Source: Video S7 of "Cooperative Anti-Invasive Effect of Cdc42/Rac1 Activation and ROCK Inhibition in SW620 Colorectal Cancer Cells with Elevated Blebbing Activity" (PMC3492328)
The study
The authors compare Matrigel invasion with RhoA, Rac1 and Cdc42 activity in a collection of colon cell lines, then test PDGF (used to raise Cdc42 and Rac1 activity) and Y27632 (an inhibitor of the kinase ROCK), alone or combined, in some of the lines.

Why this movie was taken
It follows the same SW620 cells, a line from a metastatic site of colorectal adenocarcinoma, before and after both drugs are added (40 ng/ml PDGF-BB and 10 µM Y27632 according to the methods). Single panel, differential interference contrast at 37°C, grey, with no fluorescent marker. The caption gives one picture every 3 s for 20 min before treatment, then one every 15 min for 18 h after adding it, so the time step changes greatly within the movie. No clock or scale bar is visible in the frames supplied; the file has about 285 distinct frames, fewer than these intervals would give, so the frame at which treatment starts is uncertain.

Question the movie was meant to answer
Do the shape, surface activity and contacts of SW620 cells change after the combined treatment, and if so how and when?

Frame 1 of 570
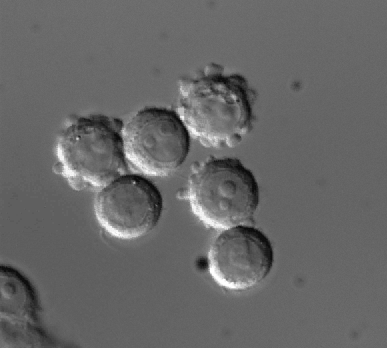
These SW620 cells are in a rounded, contractile, weakly spread state before treatment. Six near-spherical cells touch only at short contacts, with no broad lamella on any of them, which suggests that cortical tension dominates over adhesion and actin-driven spreading. Three of them carry knobs of membrane around their margins, most densely on the uppermost cell, while their neighbours are smooth, so surface activity varies between cells sharing the same medium. The knobs look like blebs. In other cells, blebs form where actomyosin contraction pressurises the cytoplasm and membrane lifts off the cortex; actin and myosin then reassemble beneath it and pull it back. One still cannot show that cycle, or exclude early apoptosis, but intact nuclei with prominent nucleoli, clear in one blebbing cell, favour living interphase cells there.

RhoA, through ROCK, normally keeps myosin II active by promoting light-chain phosphorylation and restraining its phosphatase. Y27632 should therefore relax the cortex. PDGF, if these cells respond to it, should raise Rac1 and Cdc42 activity, which favours Arp2/3-driven sheets and finger-like protrusions. The experiment asks whether tilting this balance ends the blebbing and changes cell shape and contacts. DIC reports shape and surface relief, not GTPase activity.

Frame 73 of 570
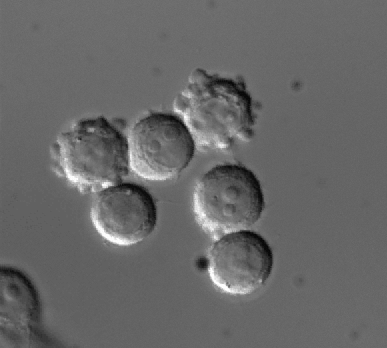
Bleb turnover is now visible in these SW620 cells. The two most active cells keep replacing the knobs on their surfaces, and the uppermost cell extends large bulges toward the cell below it and then loses them. The nucleated blebbing cell, which had a prominent knob on its free side, gradually quiets until it is almost smooth except beside its lower neighbour. This supports pressure-driven blebs being drawn back by a rebuilt actomyosin cortex, although DIC cannot show that cortex. Quieting around an unchanged nucleus with clear nucleoli argues against apoptosis in this cell; in the other two it remains possible.

The interval probably precedes drug addition, so one cell's smoothing would reflect spontaneous variation, perhaps lower contractility or firmer membrane–cortex attachment. It is therefore a caution against reading one quiet cell as a drug effect. All six cells remain round, without lamellae. Their contacts stay narrow, though the central cell now lies flatter against its blebbing neighbour, too slight a change to show stronger adhesion.

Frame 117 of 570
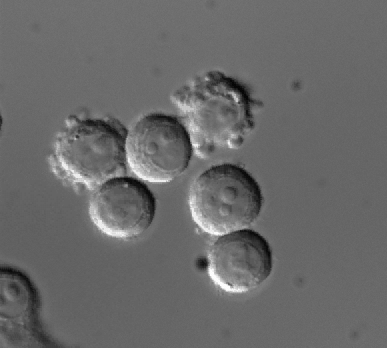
The two persistently blebbing SW620 cells stay in rapid bleb turnover. The uppermost cell pushes a bulge out beside the central cell, loses it, becomes briefly more compact and then raises new knobs. Rounded nuclei can be made out beneath the blebs of both cells, which weakens the case for apoptosis without excluding it.

The nucleated cell that was quieting has now cleared most of the blebs beside its lower neighbour and stays smooth, so individual cells can apparently leave the blebbing state on their own. I am assuming this is still before treatment, as nothing changes abruptly across the group.

The smooth lower cell of the left-hand trio draws closer to the central cell until they almost touch. Blebbing neighbours may be jostling it, or existing adhesions pulling it in; DIC cannot separate these. Fine filaments at its edge, probably filopodia or retraction fibres, come and go. None of the six spreads, but a partly visible cell at the field edge has an extended flank, so rounding may not be universal.

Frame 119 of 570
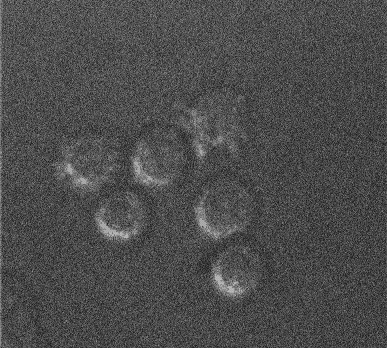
The SW620 cells show no biological response that can be read here. All six keep their arrangement and roughly round outlines, and the uppermost cell still looks irregular where its blebs were. The sudden loss of light and detail hides membrane and nuclei, so missing knobs do not mean that blebbing stopped, nor does the faded edge cell mean that it detached. The six cells are displaced together by a small, similar amount, which points to a shift of the field rather than migration.

This interruption may mark the handling around drug addition, but the frame alone cannot establish that. If so, these cells are the starting point for the response: in other cells, Y27632 relaxes actomyosin and PDGF raises ruffles within minutes. If sampling now slows to 15 min, single blebs, which usually last a minute or so, can no longer be followed, only whether a cell is blebbing at all.

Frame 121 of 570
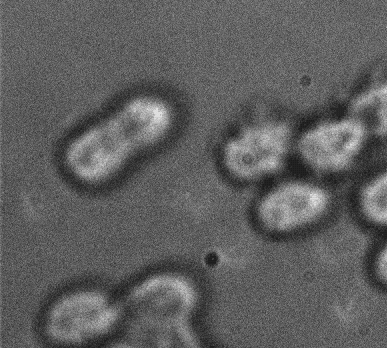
These SW620 cells keep their grouping through the interruption, with no clear response to treatment yet. The left-hand trio holds its triangular arrangement, with the other three beside it partly out of view, so these appear to be the same cells after the field was shifted, not cells that migrated. Their contacts stay short and none has spread a broad lamella.

The trio now looks oval instead of round. Relaxation of cortical tension could allow that, but all three lengthen along the same axis just as focus and contrast change, so an optical cause is more likely. The leftmost cell keeps a notched margin with faint projections on its free side, which suggests surface activity has not ended, while its lower neighbour remains smooth.

A two-lobed body brought into view could be a tightly joined pair or a late division; no furrow or chromosomes settle it. If the drugs have just been added, this is an early reference point.

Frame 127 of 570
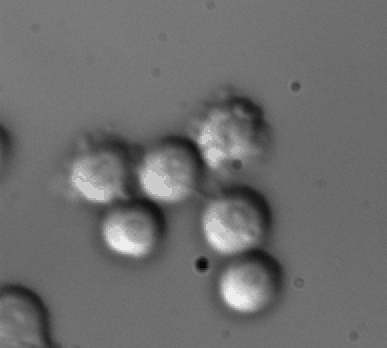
These SW620 cells come through the interruption still round and weakly spread, with the same two members of the group blebbing. Knobs crowd the uppermost cell and fringe the free side of the leftmost one. The previously quieted cell stays smooth around a visible nucleus, so each cell keeps its earlier surface state. If the drugs are already present, ROCK inhibition has not yet visibly ended blebbing or let the cells flatten; equally, this may still precede their action.

The trio is round again now that focus has recovered, so its oval shape was optical rather than cortical relaxation. While defocused, a pale patch appeared above the leftmost cell and lingered; it could be a large bleb or passing material, and no comparable bulge remains.

A fine thread now runs from the central cell toward its smooth lower neighbour, probably a retraction fibre or filopodium. One thread, perhaps only newly in focus, is not evidence of a PDGF response. Contacts otherwise remain short, without lamellae.

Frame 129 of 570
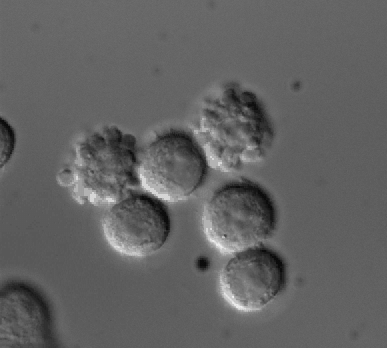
These SW620 cells remain in the same split state, with two blebbing strongly and four round and nearly smooth, so there is still no group-wide drug response. The focal plane has shifted, and knobs now appear over most of the leftmost cell rather than only its free side, as I described before; the change in focus alone could account for this difference.

The leftmost cell keeps its row of knobs and one rounded, clear bleb through the last two views, while the uppermost cell modestly rearranges its lower margin. Blebs usually turn over within a minute or so, so this persistence suggests the sampling is still fast and the 15 min series has not yet begun.

The smooth cells carry short, fine projections, probably microvilli or filopodia, and the central cell shows a clear nuclear outline. These could easily have been hidden earlier, so they are not evidence of PDGF-induced Cdc42 activity. The thread from the central cell can no longer be followed, and contacts remain short.

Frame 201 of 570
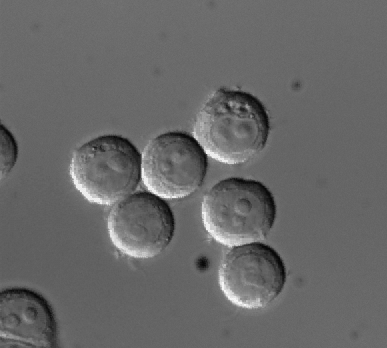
The two blebbing SW620 cells stop blebbing within minutes of the interruption, and all six cells are now nearly smooth. The leftmost cell clears first, its knobs shrinking to a fringe about 45 pictures after sharp imaging resumed. The uppermost follows about 15 pictures later, keeping only slight roughness at its free margin. While blebs last they turn over at the same number of pictures as before the interruption, so sampling has not slowed: the whole loss takes roughly 3 min at the captioned 3 s, or about 10 min if pictures are 10 s apart. Focus holds steady as the knobs disappear. Both cells end up round, with intact nuclei and nucleoli, making apoptosis, which I had left open, unlikely.

This is the response expected if Y27632 was added during the interruption: with ROCK inhibited, weaker myosin II contraction would generate too little cortical pressure for new blebs, while existing ones are reabsorbed. In gonadotrope cells 10 µM Y27632 also abolishes hormone-induced blebs [PMC5454083]. The study's untreated SW620 recording shows cells blebbing from start to end, which argues against a chance pause, but one cell here quieted earlier without an evident trigger, and PDGF's share cannot be separated.

Rounding outlasts blebbing, so quieting the cortex has not by itself produced spreading. Fine projections, probably filopodia or retraction fibres, become clearer, notably on the trio's lower cell.

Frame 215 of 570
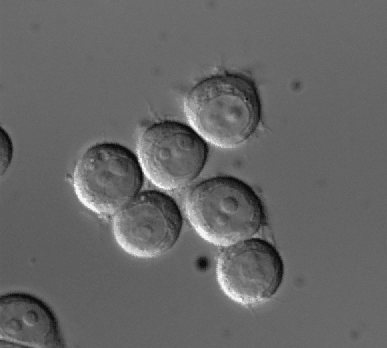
These SW620 cells now push out protrusions and gather into a tighter group, a new stage beyond the loss of blebs. Fine projections first lengthen slightly on the uppermost cell. Then the change jumps: the central and uppermost cells bear longer fringes, probably filopodia, and the nucleated cell elongates toward the trio, with an irregular, sheet-like edge briefly in the gap before it nearly meets both the central cell and the trio's lower cell. Strands also link it to its lower neighbour. Cells shift in different directions, so this is not just a displaced field.

Thin and sheet-like protrusions fit Cdc42- and Rac1-driven actin assembly on a cortex softened by ROCK inhibition, but neither activity nor PDGF's share is shown. Bodies remain rounded, so spreading is only beginning.

The jump coincides with slower sampling, which begins at frame 212: from there each picture differs from the last by about three times as much as before, with no loss of light or focus and only a slight field shift. The blebs had already gone while pictures were still closely spaced. The sequence therefore favours drug addition at the earlier interruption, loss of blebbing within minutes, and protrusion after that; addition at 212 cannot be excluded without a clock.

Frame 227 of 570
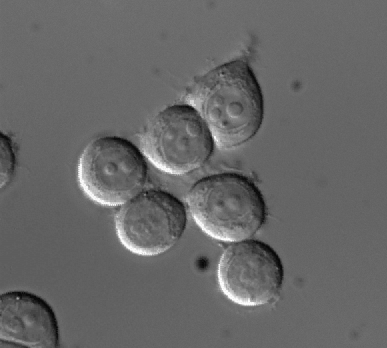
The uppermost SW620 cell is the first of the six to break its round symmetry. It draws out a corner beside the central cell, then a tip on its free side, and ends teardrop-shaped around an intact nucleus with clear nucleoli. Lower cortical tension would let local actin assembly deform the whole body instead of only raising fringes. That fits ROCK inhibition with Rac1/Cdc42-driven protrusion, though neither is measured here.

Contacts are also being exchanged. The central cell pulls away from the trio's lower cell and the leftmost one, then flattens against the uppermost cell, probably through adhesion; late on, a fringe on it reaches back toward the leftmost cell. The gathering I described earlier was therefore transient. The nucleated cell raises ragged, probably ruffle-like edges into the gap that opened.

The other cells remain mostly round, so the response is uneven. Large changes between successive pictures suggest that the slow, post-treatment series is now running.

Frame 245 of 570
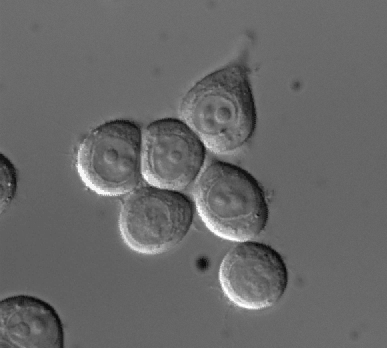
These SW620 cells convert brief, edge-to-edge touches into broad, flat contacts, and the group compacts. The central cell first sends a pointed protrusion over the shoulder of the leftmost cell and then loses it as its body swings in; the two press together until they share a nearly straight interface. It also closes on the trio's lower cell and the nucleated cell, and the ragged sheets in the gap disappear as the space closes. Meanwhile its broad face against the uppermost cell shrinks to a short contact. Adhesion probably pulls membranes together once a softened cortex can deform, as expected with ROCK inhibited, but DIC shows no junction proteins.

The uppermost cell's process lengthens while its tip stays put and its body shifts toward the group, so it looks more like an anchored tail than an advancing front. The lowest cell stays round, so the response remains uneven. I called the gathering transient too early: it has returned, with wider contacts.

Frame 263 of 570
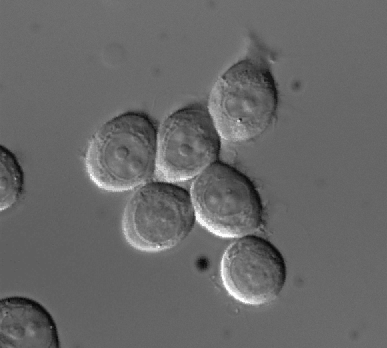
These SW620 cells keep exchanging contacts while staying joined, so adhesion appears strong enough to hold the cluster but loose enough to let cells slide. The uppermost cell flattens along the central cell's flank and extends a pointed process that briefly bridges to the nucleated cell. It then withdraws this, rounds at that end and keeps only a short contact with the central cell. The nucleated cell meanwhile presses against the central cell, forming a flat interface where there had been a gap. The straight leftmost–central interface persists.

The uppermost cell's body moves toward its outer process, which shortens and widens into a ragged edge. I earlier likened that process to an anchored tail; it now looks more like an attachment the cell pulls toward, perhaps with renewed lamellar protrusion.

Fine projections come and go on several cells, and the nucleated cell grows a fringe toward the still-round lowest cell. Blebs do not return. This fits low ROCK activity with Rac1/Cdc42-driven actin assembly, but residual contractility must be enough for withdrawal.

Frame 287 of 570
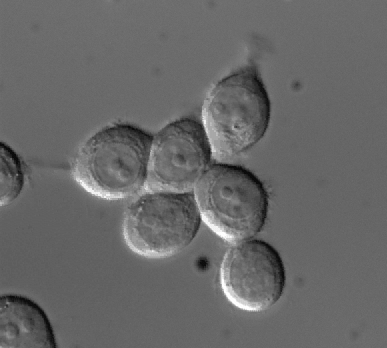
The SW620 cells tighten their cluster while the leftmost one reaches outside it. That cell raises short fringes on its free side, then sends a thin process toward the edge cell. The process is first seen as a faint spike rooted on the leftmost cell while the facing edge cell is still smooth, and it spans the gap only at the end, when fringes also appear on the edge cell. It is probably an actin-rich protrusion, consistent with Cdc42/Rac1 activity, and a strand stretched from an earlier attachment is unlikely. The leftmost cell keeps its interface with the central cell, so reaching out does not require detachment.

The trio's lower cell spreads a pale, nucleus-free rim on its free side, then loses most of it and flattens its upper side as the central gap narrows, while the central cell becomes angular between its neighbours. This suggests that adhesion and softer cortices now shape the bodies, not just their edges, and that first attempts at spreading are reversible.

The uppermost cell's body shifts back toward the group while its outer process thins and its tip stays put, so I was too quick to say the cell pulls toward that attachment; it behaves again like a tether. The lowest cell remains round, and blebs stay absent.

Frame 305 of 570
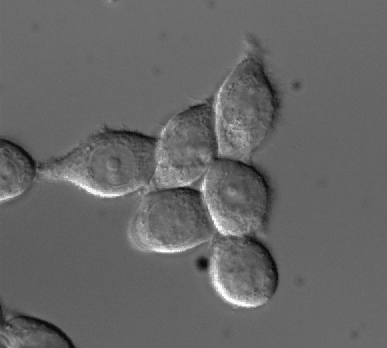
The SW620 cells now move from making fringes and contacts to spreading. The leftmost cell widens its thin process into a broad cone, starting early in the interval, and the edge cell shifts in to meet it. Its nucleus stays back with a sharp outline and nucleolus, as if the body were flattening.

The trio's lower cell extends its thin, nucleus-free rim again on its free side midway through, and this time keeps it. Because it persists, this is more likely a lamella than a bleb, and it fits Rac1/Arp2/3-driven actin assembly against a softened cortex. DIC cannot show that activity or PDGF's share.

The lowest cell, the last to hold out, moves in and flattens against the nucleated cell. The uppermost cell becomes spindle-shaped, its lower end reaching the nucleated cell again. Its outer tip repeatedly changes its ragged fringe, so my passive tether was too simple: the tip is anchored but still protrusive.

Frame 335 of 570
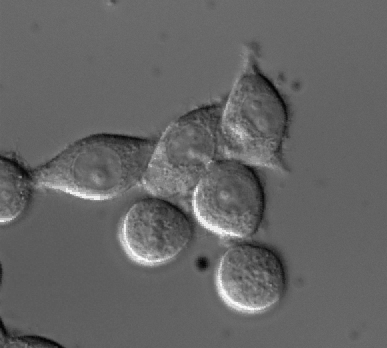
Spreading now diverges within this group of SW620 cells: some flatten further while two round up. The uppermost cell broadens its lower end into a thin foot with a pointed corner that lasts, and the central cell flattens around a now clear nucleus. Both changes fit actin-driven spreading on a softened cortex.

The trio's lower cell first stretches toward the lowest cell, then abruptly loses that extension and its rim, becomes spherical and separates from its neighbours. Its lamella was therefore not a lasting gain, as I had implied. The lowest cell also pulls away from the nucleated cell, leaving only faint strands.

In both round cells the nuclear outline gives way to coarse texture, within only a few pictures in the lowest cell, and a dark band begins to cross the trio's lower cell at the end, perhaps chromosomes gathering into a metaphase plate. Mitotic entry is therefore the likeliest reading; lost adhesion or early injury is less so, and no furrow yet settles it. Mitotic rounding usually draws on RhoA–ROCK tension, but osmotic pressure also contributes and 10 µM Y27632 may leave some contractility. Neither cell blebs.

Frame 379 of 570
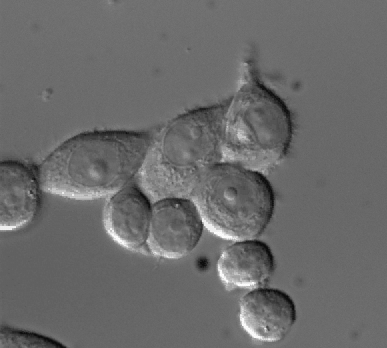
Both rounded SW620 cells were in mitosis, and both now divide, so lost adhesion or injury no longer needs to explain their rounding. The trio's lower cell cleaves first, furrowing within about three pictures. Its daughters briefly carry small bulges near the furrow and the outer margin, then smooth, press into a flat interface, regain nuclear outlines and settle against the leftmost, central and nucleated cells. The lowest cell holds a metaphase plate through nearly 40 pictures and then splits as quickly into two round daughters. If the slow series covers 18 h, pictures are about 3 min apart: furrowing then takes under 10 min, as in other human cells, while that metaphase lasts nearly 2 h, which looks long. Whether the drugs delay it cannot be told from one cell.

Cytokinesis needs RhoA-driven actomyosin at the equator. With Y27632 probably present, enough contractility remains, perhaps because inhibition is partial or because citron kinase and other myosin activators contribute. The bulges resemble the blebs dividing cells commonly make, so blebbing is not wholly abolished.

The uppermost cell loses its lower pointed corner, so that foot was less lasting than I said. The leftmost cell's taper broadens into a wider contact with the edge cell.

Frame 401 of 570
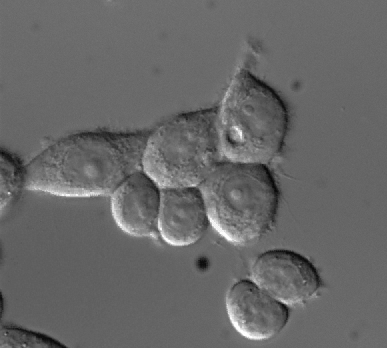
The two new daughter pairs of SW620 cells now re-enter interphase by different routes. The trio's daughters stay in the cluster, flattening and becoming wedge-shaped as they press against the central and nucleated cells. The outer pair loses its small furrow bulges early, detaches from the nucleated cell, then forms a flat sister interface and pivots. By the end the upper sister is oval, with a nuclear outline returning and a fringe on its free side. This fits falling mitotic tension with renewed adhesion and actin protrusion, and the brief bulges fit division rather than a return to sustained blebbing.

A faint strand still reaches toward the pair from the nucleated cell, whose filopodia-like projections lengthen. The leftmost cell stretches as the edge cell recedes, so the wider contact I described has narrowed to a point.

In the uppermost cell, a bright patch resolves into a rounded, refractile body, possibly a vacuole; a macropinosome is conceivable, but uptake was not seen. Softer nuclear outlines at the end probably reflect focus.

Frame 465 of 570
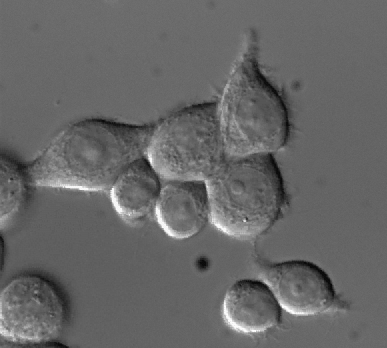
The outer pair of sister cells now diverges: the upper one polarises, while the lower stays round with only short fringes. The upper sister first builds a ragged tip on its free side, then a second process from the opposite end, which thickens and finally meets the fringe of the nucleated cell. Both processes fit Rac1/Cdc42-driven actin assembly on a cortex made pliable by low ROCK activity, though neither is measured. Equal age and shared medium do not give equal spreading, so adhesion probably differs between the sisters.

The trio's daughters round up again and their mutual contact narrows, so their wedge shapes were less settled than I implied. The uppermost cell's vacuole-like body shrinks and disappears early, by fusion, collapse or leaving focus, and the cell draws into a sharper teardrop.

A large round cell without a nuclear outline comes into view near the field edge. Mitotic rounding is possible, but no metaphase plate shows. Sustained blebbing remains absent.

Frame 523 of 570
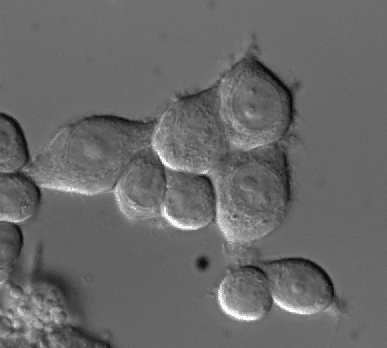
The large round cell near the field edge appears to be dying. It stays round without a nuclear outline for many pictures, then its surface roughens, its body becomes smaller and coarsely granular, and it ends as a cluster of small rounded bodies, a pattern that fits apoptotic blebbing and fragmentation. No division was seen, so death after a mitotic arrest is possible. One death cannot be pinned on the drugs, and these lasting blisters are not the reversible pre-treatment blebs.

The main cluster stays viable and cohesive. The trio's daughters rebuild a broad contact, and the left one ends with a thin rim around its clear nucleus, suggesting renewed spreading. Late on, the uppermost cell loses most of its long process and broadens into a polygon. The nucleated cell loses its link to the outer pair, then makes a ragged one. The upper sister shortens its inner process and becomes more oval at the end but keeps its tapered outer tip, so its polarity weakens without being lost; the lower sister stays round.

Two round cells now meet the leftmost cell's taper. A blurred body lay beside the edge cell before the second came abruptly into focus with no furrow seen, so arrival from another level is likelier than division.

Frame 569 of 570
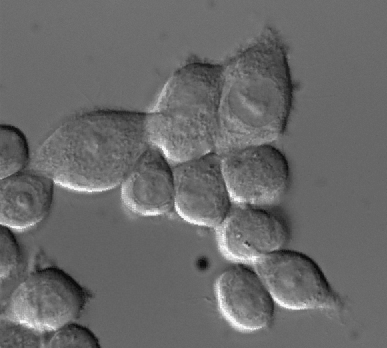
The nucleated SW620 cell, long one of the spread ones, now divides. It first draws in its ragged link to the outer pair, rounds up as its nuclear outline vanishes, shows a faint band across its middle, probably a metaphase plate, and splits into two round daughters. One stays against the trio's daughters and the other meets the outer pair, so division helps reconnect the group. As after the earlier divisions, enough equatorial contractility evidently remains for cytokinesis.

The interphase neighbours keep spreading: the uppermost cell lengthens to a fringed point, while the central cell broadens along it and over the leftmost one's edge. The upper outer sister becomes a two-ended spindle again, and its round sister elongates slightly at last.

Near the field edge a smooth cell body emerges, at first blurred, behind the blistered cell's fragments; it sharpens and grows fringes as the rounded bodies disperse. It may be a neighbour rising into focus where another cell died, or the same cell recovering after shedding blisters; the overlap hides which.

By the end, sustained blebbing has given way to protrusions and broad, changeable contacts, interrupted by mitotic rounding. This fits low ROCK with Rac1/Cdc42-driven actin assembly, but without single-drug controls here the two contributions cannot be separated.

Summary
The shape of these SW620 cells appears to reflect a balance between cortical tension, which RhoA–ROCK normally raises through myosin II, and protrusion driven by Rac1/Cdc42-dependent actin assembly. DIC shows only the outcome. Six round cells with narrow contacts begin the movie, three of them blebbing (frame 1). One quiets spontaneously by about frame 117. After an interruption (about 119–127), two still bleb at 129, and both are nearly smooth by about 188. Fringes and sheets then appear (212–215), the uppermost cell becomes teardrop-shaped (by 227), contacts broaden (by 245), and some cells elongate and flatten (287–335). Two cells round up and divide (346–348 and 377–379), and a third divides by 567, after which daughters re-form contacts. Spreading stays uneven and often reverses.

No clock is supplied. All 570 pictures differ. Picture spacing is fast for frames 1–211, on both sides of the interruption, and slow from 212. If the interruption marks drug addition, blebbing ended about 60 pictures after sharp imaging resumed: about 3 min at the captioned 3 s, or about 10 min if 118 pictures cover the 20 min. The 359 slow pictures would be about 3 min apart over 18 h, not 15 min, which also gives a realistic furrowing time. On that scale the teardrop comes at about 50 min, flat contacts by under 2 h, spreading at 4–6 h and the divisions at about 7, 8 and 18 h.

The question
Largely answered for how and in what order; the causes are not separated. Blebbing cells (1, 129) become smooth within minutes (by 188), protrusions and a tapered body follow (212–245), short contacts become flat interfaces (245), and several cells spread (305–335, 569). The changes are therefore staged: blebs go first, then protrusions and contacts appear, then flattening.

Drug addition is not marked, but the interruption in light, focus and field is the likeliest moment, and addition at 212 cannot be excluded. The study's untreated SW620 recording blebs throughout, and its recording after 24 h of both drugs shows flattened cells with long processes and no sustained blebbing, so the direction of change agrees. Continuing attachment over many hours could still promote spreading, because no untreated 18 h series is available. Without a single-drug series, Y27632 and PDGF cannot be separated, and neither GTPase activity nor invasion was measured.

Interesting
1. Cells still round up and complete apparent cleavage (346–379, 564–569) late in the movie, presumably with Y27632 present, and one holds a metaphase plate for nearly 40 pictures, close to 2 h on the estimate above. ROCK may be only partly inhibited, or citron kinase and other myosin activators may suffice. The divisions are clear; the mechanism, and whether metaphase is delayed by the drugs, are guesses. Test with phospho-myosin staining, a Y27632 dose series and citron kinase knockdown, timing mitosis against untreated cells.

2. The outer sister cells differ: one sends out two processes while the other stays round (401–465), and the difference persists, weakening near 523 and recovering by 534. Only at the very end does the round sister elongate slightly. Unequal adhesion or inherited cortex could explain it. Confidence is good for the difference, low for the cause, since this is one pair. Track many pairs with actin and paxillin reporters, with and without drugs.

3. One blebbing cell quiets while two neighbours continue (1–117), probably before treatment. Cells may switch between blebbing and quiet states through tension or membrane–cortex attachment. The observation is firm, but it is one cell. Image a RhoA biosensor with labelled ezrin in untreated cells.

